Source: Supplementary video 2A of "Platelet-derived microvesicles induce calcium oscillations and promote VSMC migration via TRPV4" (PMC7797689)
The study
The authors collect microvesicles released by collagen I-activated rat platelets (PMVs), add them to cultured vascular smooth muscle cells from rat thoracic aorta, and examine cytoplasmic calcium and cell migration.

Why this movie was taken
It belongs to a pair comparing cells before and after addition of PMVs or plain DMEM medium (control). The supplement lists A as PMVs and B as DMEM, but the paper's lettering is not consistent for other videos, so the treatment here is not fully certain. The cell, starved of serum for 6 h beforehand, expresses a FRET calcium biosensor (ECFP and YPet). Colours are a heat map of the FRET/ECFP emission ratio: hot colours mean high ratio (high calcium), cold colours low; black is background. Single panel, live widefield imaging on an inverted microscope. Images were taken every 30 s according to the methods; no clock or scale bar is visible in the frames supplied, and the frame of addition is not known.

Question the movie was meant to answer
Does the calcium signal in the cell change over time around the addition, and if so, when, where and how?

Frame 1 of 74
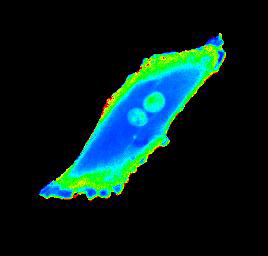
A single vascular smooth muscle cell from rat aorta lies spread on its substrate, carrying a sensor whose FRET/ECFP ratio rises when calcium binds. In such cells, pumps in the plasma membrane and sarcoplasmic reticulum normally hold cytoplasmic calcium near 100 nM. Receptor-triggered store release or entry through membrane channels can raise it within seconds, activating myosin through calmodulin and influencing adhesion turnover and migration. The experiment asks whether platelet microvesicles, or possibly only plain medium given the uncertain labelling, shift that balance. Sampling every 30 s could miss brief spikes but should capture sustained rises or slow oscillations.

At the start the cell appears to be at rest: its thick central cytoplasm has a uniformly low ratio, with no local flash or wave front. Two adjacent round bodies with a higher ratio are probably nuclei, making the cell binucleate; their offset could reflect a different sensor environment rather than higher calcium. The thin peripheral lamella also reads higher, which might indicate calcium near the membrane, but sparse sensor there makes the ratio sensitive to background, especially at the extreme rim. Small low-ratio lobes at both tips may be ruffles or adhesive protrusions. The central cytoplasm is therefore the safest baseline.

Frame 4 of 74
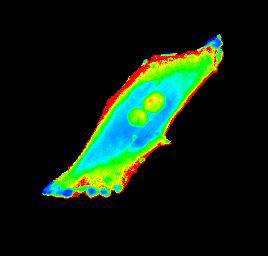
Cytoplasmic calcium probably rises abruptly throughout the cell. The ratio holds near baseline through frame 3, then by frame 4 it climbs in the central cytoplasm, both nuclei and the lamella together, so the rise took no more than about 30 s. That speed suits store release through IP3 or ryanodine receptors, membrane entry, or both; sampling is too sparse to show where it began or whether a wave crossed the cell. The nuclei rise with the cytoplasm, as expected when calcium moves freely through nuclear pores. They climb further up the display scale than the cytoplasm does, but without calibration this cannot be read as a larger calcium change.

The lamella reaches the top of the scale at its rim, but its higher starting ratio and thinness prevent reading this as entry at the membrane. Because the thick centre also rises, changed background alone is an unlikely cause, although a focus or pH shift remains possible. The jump may mark the addition, but nothing here identifies it or the trigger. The outline barely changes, so no clear contraction accompanies the rise yet.

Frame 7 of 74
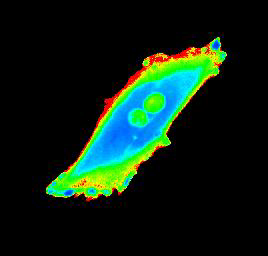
The cell is clearing the frame 4 rise, but only in part. By frame 7 about half of the rise remains in the central cytoplasm and about 60% in both nuclei, all still clearly above their levels in frames 1 to 3. If this is calcium, SERCA and plasma-membrane pumps are probably outpacing a release or entry that has weakened. The descent is uneven: the ratio falls at frame 5, partly recovers at frame 6 and drops again at frame 7. The rebound could be a smaller second release or focus and illumination flicker riding on the decline. Flicker of one frame would have returned to baseline, so the raised level that persists favours a real transient; a lasting pH or focus shift is still possible. The outline passes through the rise without a jump, so there is no mechanical mark of an addition.

The margin remodels meanwhile: the lower tip draws in slightly, and small lobes change along the upper edge and lower corner. This is probably local ruffling and adhesion turnover, with no clear whole-cell contraction. Ratios in these moving lobes are unreliable if the two channels were exposed sequentially.

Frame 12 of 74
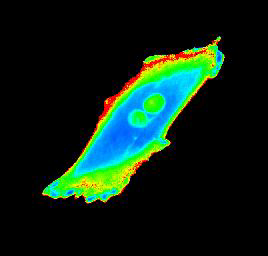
The cell's calcium signal stays raised and keeps sinking slowly over these two and a half minutes. The whole cell ticks up at frame 8, dips by frame 11 and recovers slightly at frame 12, when the cytoplasm and both nuclei still hold nearly half of the frame 4 rise above their starting level. A gradual decline over minutes fits pumps working against lingering release or entry. The small ups and downs, shared across the cell and without a wave, could be minor releases or frame-to-frame flicker.

The edge is active as well. At the upper end, the pointed lobe shrinks to a thin strand, probably held by a remaining adhesion, while the low-ratio lobes beside it merge into a broader one. The lower tip, which had drawn in, creeps outward again as lobes along its edge shift. Such exchange fits actin-driven ruffling with adhesion turnover, and it proceeds while the whole-cell signal falls. The persistent lobes are probably thicker folds whose low ratio resembles the thick centre, favouring thickness over local calcium as the source of the rim's high ratio.

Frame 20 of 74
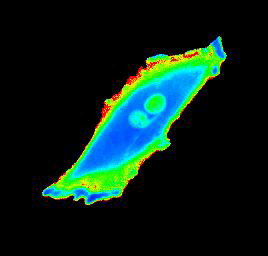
The cell completes most of its return from the frame 4 rise. By frame 20 about a fifth of the rise remains in the cytoplasm, a similar share in the larger nucleus and about a tenth in the smaller one. From frame 4 the decline runs with a time constant of roughly three to four minutes, slow for one brief release and more like pumps clearing calcium against dwindling entry or release; faster bleaching of YPet than ECFP could add to it. On the way down the whole cell alternates, higher at frames 14, 16 and 18 and lower at 13, 15, 17 and 19. That could be calcium oscillation sampled too slowly, but a swing at the sampling limit with no wave could equally be lamp, exposure or focus flicker.

Protrusion is shifting between sites. At the upper end, the thin strand broadens from about frame 15 into a triangular, low-ratio lobe, probably as actin rebuilds a lamella or ruffle from its adhesion, while the neighbouring side lobe breaks up and shrinks. At the opposite tip, separate lobes fuse into longer folds. With both ends active and the body in place, the cell has no clear migratory direction. Gaps of missing signal in the upper rim's high-ratio band further suggest sparse sensor rather than local calcium there.

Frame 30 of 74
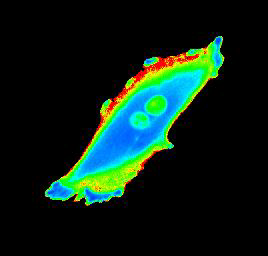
The cell shows no new lasting calcium rise over these five minutes; its average level has flattened a little above that of frames 1 to 3. The ratio in its central cytoplasm and nuclei lifts at frame 23, falls sharply at frame 24, recovers over the next two frames and jumps again at frame 30. The last rise is shared across the cell and about as large as the earlier swings, but the whole cell also shifts slightly at frame 30, so refocusing or disturbance of the dish could account for it. It could also mark the addition or the start of a calcium response; only later frames can separate these. The partial recovery in the smaller nucleus makes bleaching alone a less convincing explanation for its earlier fall.

The margin keeps remodelling. The lobe at the lower tip broadens as a cleft opens beside it, and small folds appear along the upper flank. The opposite flank becomes a smoother concave arc ending in a pointed protrusion, probably under cortical tension between persistent adhesions. The cell body does not advance toward either end.

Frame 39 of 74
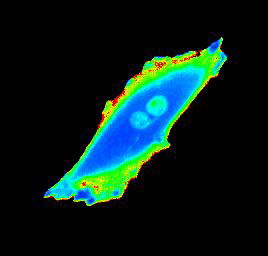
The cell shows no sustained calcium rise over these four and a half minutes; instead its signal swings up and down around an unchanged mean. The central cytoplasm and both nuclei fall by frame 31, rise at frame 33, dip at 34, rise to frame 36, fall at 37, peak at frame 38 as high as at frame 30, and drop at frame 39 back to about the frame 31 level. Calcium oscillations faster than the sampling are possible. Swings that reverse within one frame, in step across cytoplasm and nuclei with no origin or wave, could equally be focus or lamp flicker, and the outline does not contract or relax with them.

The margin keeps exchanging protrusions. At the upper end, the long low-ratio lobe divides into a pointed tip and a side lobe, beside which a small bulge pushes out from frame 37. At the opposite end, the cleft closes by frame 33 and the long fold shrinks to small patches within thinner lamella, probably as ruffles flatten and actin refills the edge. The pointed flank protrusion shortens. The cell body stays put, so this turnover has not become migration.

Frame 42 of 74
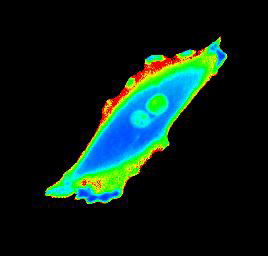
The cell continues its brief up-and-down swings rather than starting a distinct calcium rise. The ratio lifts at frame 40, slips back at frame 41, then climbs at frame 42 in both nuclei and the cytoplasm, reaching no higher than the lifts at frames 30, 36 and 38. The upper half of the body rises while the lower half barely moves. A small store release or membrane entry could do this, with calcium passing into the nuclei. The upper half also moved more in the earlier swings, so its lead is weak evidence for an origin there; thinner cytoplasm more sensitive to background or focus would behave the same way.

The upper-flank lamella saturates as a broad band, yet the lobes along its edge stay low. The lamella is probably thinning between thicker ruffles, which exaggerates any ratio change there, so the band is weak evidence for local calcium entry.

At the lower end, separate patches fuse by frame 41 into one scalloped ridge, reversing the recent flattening. At the upper end, the side lobe consolidates as the tip lobe shrinks, probably by continuing actin turnover without body movement.

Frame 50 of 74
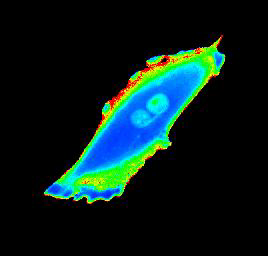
The cell does not build on the frame 42 lift, so that was not the start of a sustained calcium rise. Over these four minutes the central cytoplasm and both nuclei fall at frame 43, lift again at frames 46 and 49, and drop at frame 50 to the lowest level of the interval. Small releases cleared by pumps remain possible, but rises and falls this brief and without a wave again fit focus or lamp flicker. The lifts at frames 46 and 49 are again stronger in the upper half, a repeated bias that could reflect thinner cytoplasm there as well as local calcium.

The lower tip changes progressively instead: a low-ratio patch appears by frame 45 and spreads through the lobe, probably as a ruffle thickens there rather than as calcium falls locally. The cleft beside it narrows. At the upper end, the tip lobe thins to a strand beside a compact side lobe. On the upper flank, a notch between lobes becomes an enclosed gap by frame 46, either bridged by lamella or too thin to register sensor.

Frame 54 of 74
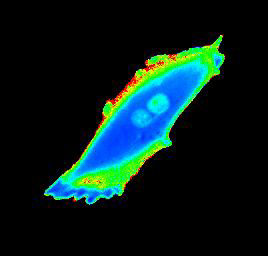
The cell again shows a brief lift without a lasting calcium response. At frame 51 the ratio rises together in the cytoplasm, both nuclei and the lamella. By frame 52 most of this is gone, and by frame 54 the cytoplasm and nuclei sit at or slightly below their frame 50 level. A small release cleared by pumps is possible, but a one-frame change shared by the whole cell is no stronger evidence for calcium than the earlier flickers.

The margin fills in its gaps. At the lower tip, the cleft closes by frame 53, and the low-ratio lobes join into one scalloped ridge, probably as neighbouring ruffles merge. On the upper flank, the enclosed gap shrinks at frame 52 and is nearly filled by frame 54, probably by actin-driven lamella. The strand at the upper end broadens slightly as its ratio falls, while the small flank lobes rise, opposite changes that fit shifting thickness better than calcium. The body stays in place.

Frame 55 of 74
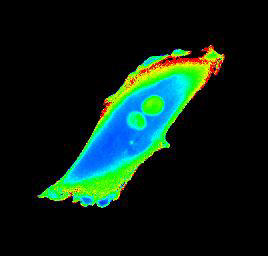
The cell probably passes through an unrecorded pause here, perhaps for the addition. Its outline changes about four times as much as in an ordinary interval, by far the largest jump so far. Both nuclei and the thick body move toward the lower end, the smaller nucleus changes shape, and protrusions are rebuilt at both ends. Since the flank protrusion and upper extremity move much less, a stage shift alone cannot explain this.

The ratio rises in both nuclei and in the cytoplasm, more toward the upper end than in the lower half, from the low point of frame 54. The nuclei gain most on the display scale, but they also did so in the earlier rise and swings, and the level reached is only slightly above the lifts at frames 30 and 38. Calcium could have risen and spread into the nuclei. Their edges and a small perinuclear spot are also sharper, so refocusing or a restarted acquisition could contribute. Whether cytoplasm and nuclei stay raised together is the test.

The upper strand is lost and the upper lamella breaks into islands beside a saturated rim, probably by retraction and thinning. At the lower tip the scalloped ridge becomes two compact ruffles in thinner lamella, while its outer corner extends.

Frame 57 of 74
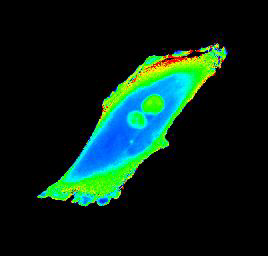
The cell holds the frame 55 rise for another minute, so this is not a one-frame flicker. Both nuclei stay at the frame 55 level, the smaller one becoming patchier, and the central cytoplasm keeps most of its gain. Nucleus and cytoplasm staying raised together is what a modest calcium elevation should give; in HeLa cells nuclear calcium changes mirror those of the cytosol [PMC8467696]. The still-crisp nuclear edges mean that a lasting change of focus or acquisition remains an alternative, since that would persist as well.

The upper end is probably re-spreading. By frame 56 a thin strand links its tip to the neighbouring flank island, enclosing a narrow gap, and by frame 57 the tip reaches slightly outward, as expected if actin rebuilds the lamella. The rim there falls from saturation to a mottled mixture of high and low ratios while the nuclei hold, which fits new, thin, sensor-poor lamella better than local calcium removal. At the lower tip, one ruffle becomes more diffuse while its neighbour persists.

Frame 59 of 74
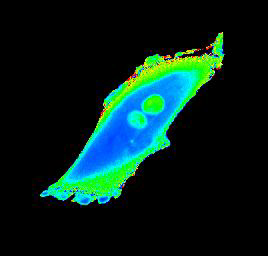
The cell pushes out a new process at its upper end, the clearest directional extension since the frame 55 rebuild. A narrow point emerges by frame 58 and is longer and broader by frame 59, probably as actin assembly drives a lamella from the tip that had begun to re-spread. The thin strand to the flank island still bridges a gap, so the lamella there is not filled in. At the opposite end the outer corner draws back slightly and the two ruffles stand out as compact lobes. The nuclei and body stay in place, so this is not yet migration.

The calcium signal falls as the process extends. At frame 58 the upper cytoplasm loses more than half of its frame 55 gain, both nuclei lose a smaller share, and the saturated upper-flank band and opposite rim fall too; the lower cytoplasm barely moves. Because the thick body takes part, pumps clearing a modest elevation is a reasonable reading, though thickness or background probably exaggerates the loss at the edges. The nuclei remain crisp and keep most of their rise, which calcium alone does not easily explain, so a lasting focus or acquisition change may underlie that part.

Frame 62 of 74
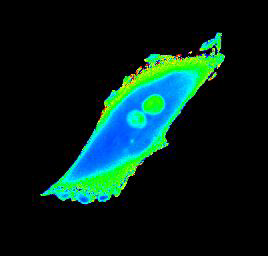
The cell's calcium stays level over this minute and a half. Both nuclei keep their ratio, the larger still above the smaller, and the central cytoplasm ends where it began. At frame 60 the upper-flank rim rises and falls back by frame 61; the nuclei and cytoplasm tick up with it only slightly, so a tiny shared fluctuation is amplified at the thin edge and calcium entry there is not supported.

The upper process stops lengthening, so frame 59 did not begin sustained advance. Instead its shaft narrows while a side lobe grows toward the flank, leaving a gap at the base, probably as actin assembly shifts sideways. The strand to the flank island fragments from frame 60 and is nearly gone by frame 62; it either broke and retracted or became too thin to register sensor. A blunt corner pushes out at the process base by frame 61.

At the lower end, the outer lobe sharpens into a point and clefts between ruffles partly fill, probably with lamella. The body stays put: the edge is remodelling without a matching calcium change.

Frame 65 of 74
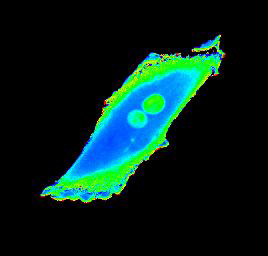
The cell rebuilds lamella along its upper flank while its calcium stays level: the central cytoplasm and both nuclei show no change beyond flicker. The ragged islands and gaps on that flank begin to join at frame 63. By frame 64 they form a nearly straight, continuous edge, probably as actin-driven lamella fills between adhesions, so the thinning after frame 55 is being repaired there.

The side lobe of the upper process lengthens toward the flank, but a gap still separates it from the body. Just below the process, the fragments on the opposite flank become a short lobe by frame 64. At the lower end, the sharp outer point broadens and the compact ruffles merge into a scalloped band, probably as ruffles spread and flatten. The flank protrusion becomes blunter.

At frame 65, low ratios line one side of the cell and high ratios the opposite side and lower edge, as expected from slight channel misregistration rather than polarised calcium. The body does not advance.

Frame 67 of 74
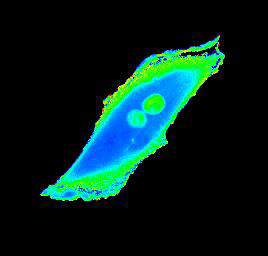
The cell closes most of the open stretch on its upper flank while its calcium stays level. At frame 66 the side lobe still ends free, with only a small point rising from the flank edge. By frame 67 a continuous band joins the lobe to the flank's shoulder and encloses a narrow slit. The joined stretch is longer than the larger nucleus is wide, probably too far for one tip to grow in 30 s. More likely, a lamella already there but too thin to register sensor thickened into a ruffle along its edge, or a broad front advanced a short way. The slit may therefore be thin lamella rather than a true hole.

At the lower tip, the separate low-ratio ruffles shrink to one main patch, probably as they flatten. The flank protrusion loses its low-ratio lobe by frame 66. The upper lamella's brief lift at frame 66 reverses by frame 67, without the central cytoplasm or nuclei following, so it does not support calcium entry. The body stays in place.

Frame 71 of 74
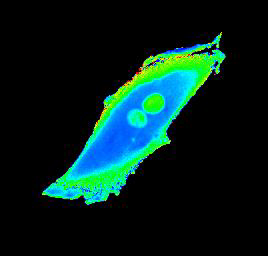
The cell consolidates the newly closed upper flank into a thicker margin, with no sustained calcium rise. A low-ratio ridge appears along the outer edge of the joining band by frame 69 and persists to frame 71. This supports the frame 67 reading of a ruffle thickening there, although outward movement between the two exposures could also lower the ratio. The slit behind it narrows but stays open, and a second one opens near the flank's shoulder, so the lamella between ruffle and body remains thin or incomplete.

At frame 70 the upper rim saturates while the upper cytoplasm and both nuclei lift a little together; by frame 71 the rim has largely fallen back, and the cytoplasm and smaller nucleus have lost much of their lift. The shared lift allows a small, brief calcium fluctuation, with the thin edge exaggerating it, but a one-frame change could also be flicker.

At the lower end, low-ratio patches merge within the outer lobe while a separate lobe pushes out beyond a widening notch. Beside it the edge becomes ragged, and the flank protrusion sharpens, probably from local actin assembly and uneven retraction. The body does not advance.

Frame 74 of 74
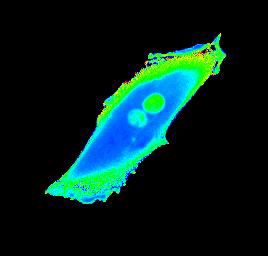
The cell ends the movie with a nearly level calcium signal and an edge that is still remodelling. The central cytoplasm barely changes and both nuclei drift down a little, the smaller one proportionally more. The upper rim rises at frame 72 and falls back by frame 74 without a rise in them, so it again gives no good evidence for calcium entry.

The slit behind the upper band narrows and fills with mottled signal, while by frame 73 the upper process joins the adjacent corner, probably as thin lamella thickens between them. The consolidation is uneven: the low-ratio ridge shrinks toward the upper end, and the band's shoulder frays into strands. At the lower end, the notch closes by frame 73 and low ratios shift from the outer lobe to the advancing margin beside it, as expected if one ruffle flattens while another forms.

Overall, the clearest calcium-like event is the whole-cell rise at frame 4, which took about eight minutes to fade. The smaller step at frame 55 partly relaxed at frame 58 and left the nuclei raised to the end; it coincides with a break in the recording, so refocusing or a changed acquisition could explain it. The cell made no net migration.

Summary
This rat aortic smooth muscle cell balances calcium release and entry against pumping, while actin assembly and adhesion turnover reshape its margin. At frame 4 (about 1.5 min) the ratio jumped across cytoplasm, nuclei and lamella within one 30 s interval. It then faded over about eight minutes: half or more of the rise remained at frame 7, nearly half at frame 12 and a fifth or less at frame 20, a time constant of roughly three to four minutes. From then to frame 54 the signal swung up and down, often reversing every frame, around a mean that drifted down to a low at frame 54.

At frame 55 (nominally 27 min) outline and body jumped, so recording was probably interrupted for an unknown time. Cytoplasm and nuclei rose together and stayed up through frame 57; at frame 58 the upper cytoplasm lost more than half of its gain, while the nuclei kept most of theirs and ended above their frame 1 level. The rapid swings became about five times smaller after the break. The nuclei returned close to their starting positions and a small perinuclear spot became distinct again, so focus and alignment may have changed. Both ends kept exchanging ruffles throughout. From frame 63 (31 min) the upper flank rebuilt its fragmented edge, enclosing slits that only partly filled by the end. The cell did not migrate.

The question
Yes, the signal changes, but the movie does not tie the change to the addition. The strongest event is the frame 4 rise: abrupt, present in the whole cell and slow to fade, as expected of release or entry followed by pumping. The outline runs smoothly through it, with no sign of a disturbance. The second, at frame 55, is smaller, little above the peaks of the earlier swings, and coincides with the break. Frame 55 is the better mechanical candidate for an addition, frame 4 the better calcium response. I cannot choose between them. Focus, pH or illumination could contribute to either, and time across the break is uncertain.

The paired movie, labelled as DMEM, shows a far larger whole-cell rise that fades over tens of frames, beginning at a jump in its outline. That pattern would be expected of PMVs, so the labels may be exchanged and this cell may be the control; this is a guess. Ten of that movie's 90 frames repeat elsewhere in it, most of them its supposed baseline, so it is a weak comparison. With uncertain treatment and one cell, the effect of PMVs stays open.

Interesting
The frame 4 rise appeared with no visible disturbance. It may be spontaneous release, an answer to a gentle addition, or a pH or optical change. I am fairly sure of its course, less of its cause. Marking the addition time, repeating with medium alone and with 2-APB or calcium-free medium, and imaging a calcium-insensitive sensor would separate these.

The two nuclei read above the cytoplasm throughout, and the larger above the smaller. Sensor environment, optical thickness or real nuclear differences could cause this. The offset is certain, its cause is not. Ionomycin/EGTA calibration with confocal imaging would test it.

The swings are strong from frame 4 to 54 and weak in the three frames before and the twenty after. They may be calcium oscillations sampled too slowly, or lamp and focus flicker removed when recording restarted. I lean toward flicker. Imaging every second, with an unresponsive reference cell in the field, would decide.

Both ends ruffle for the whole movie, during the frame 4 decline and in level periods alike. Protrusion here may depend mainly on local Rac and actin signalling. I am fairly sure of the remodelling, less of its independence from calcium; actin and paxillin markers with and without BAPTA would test it.

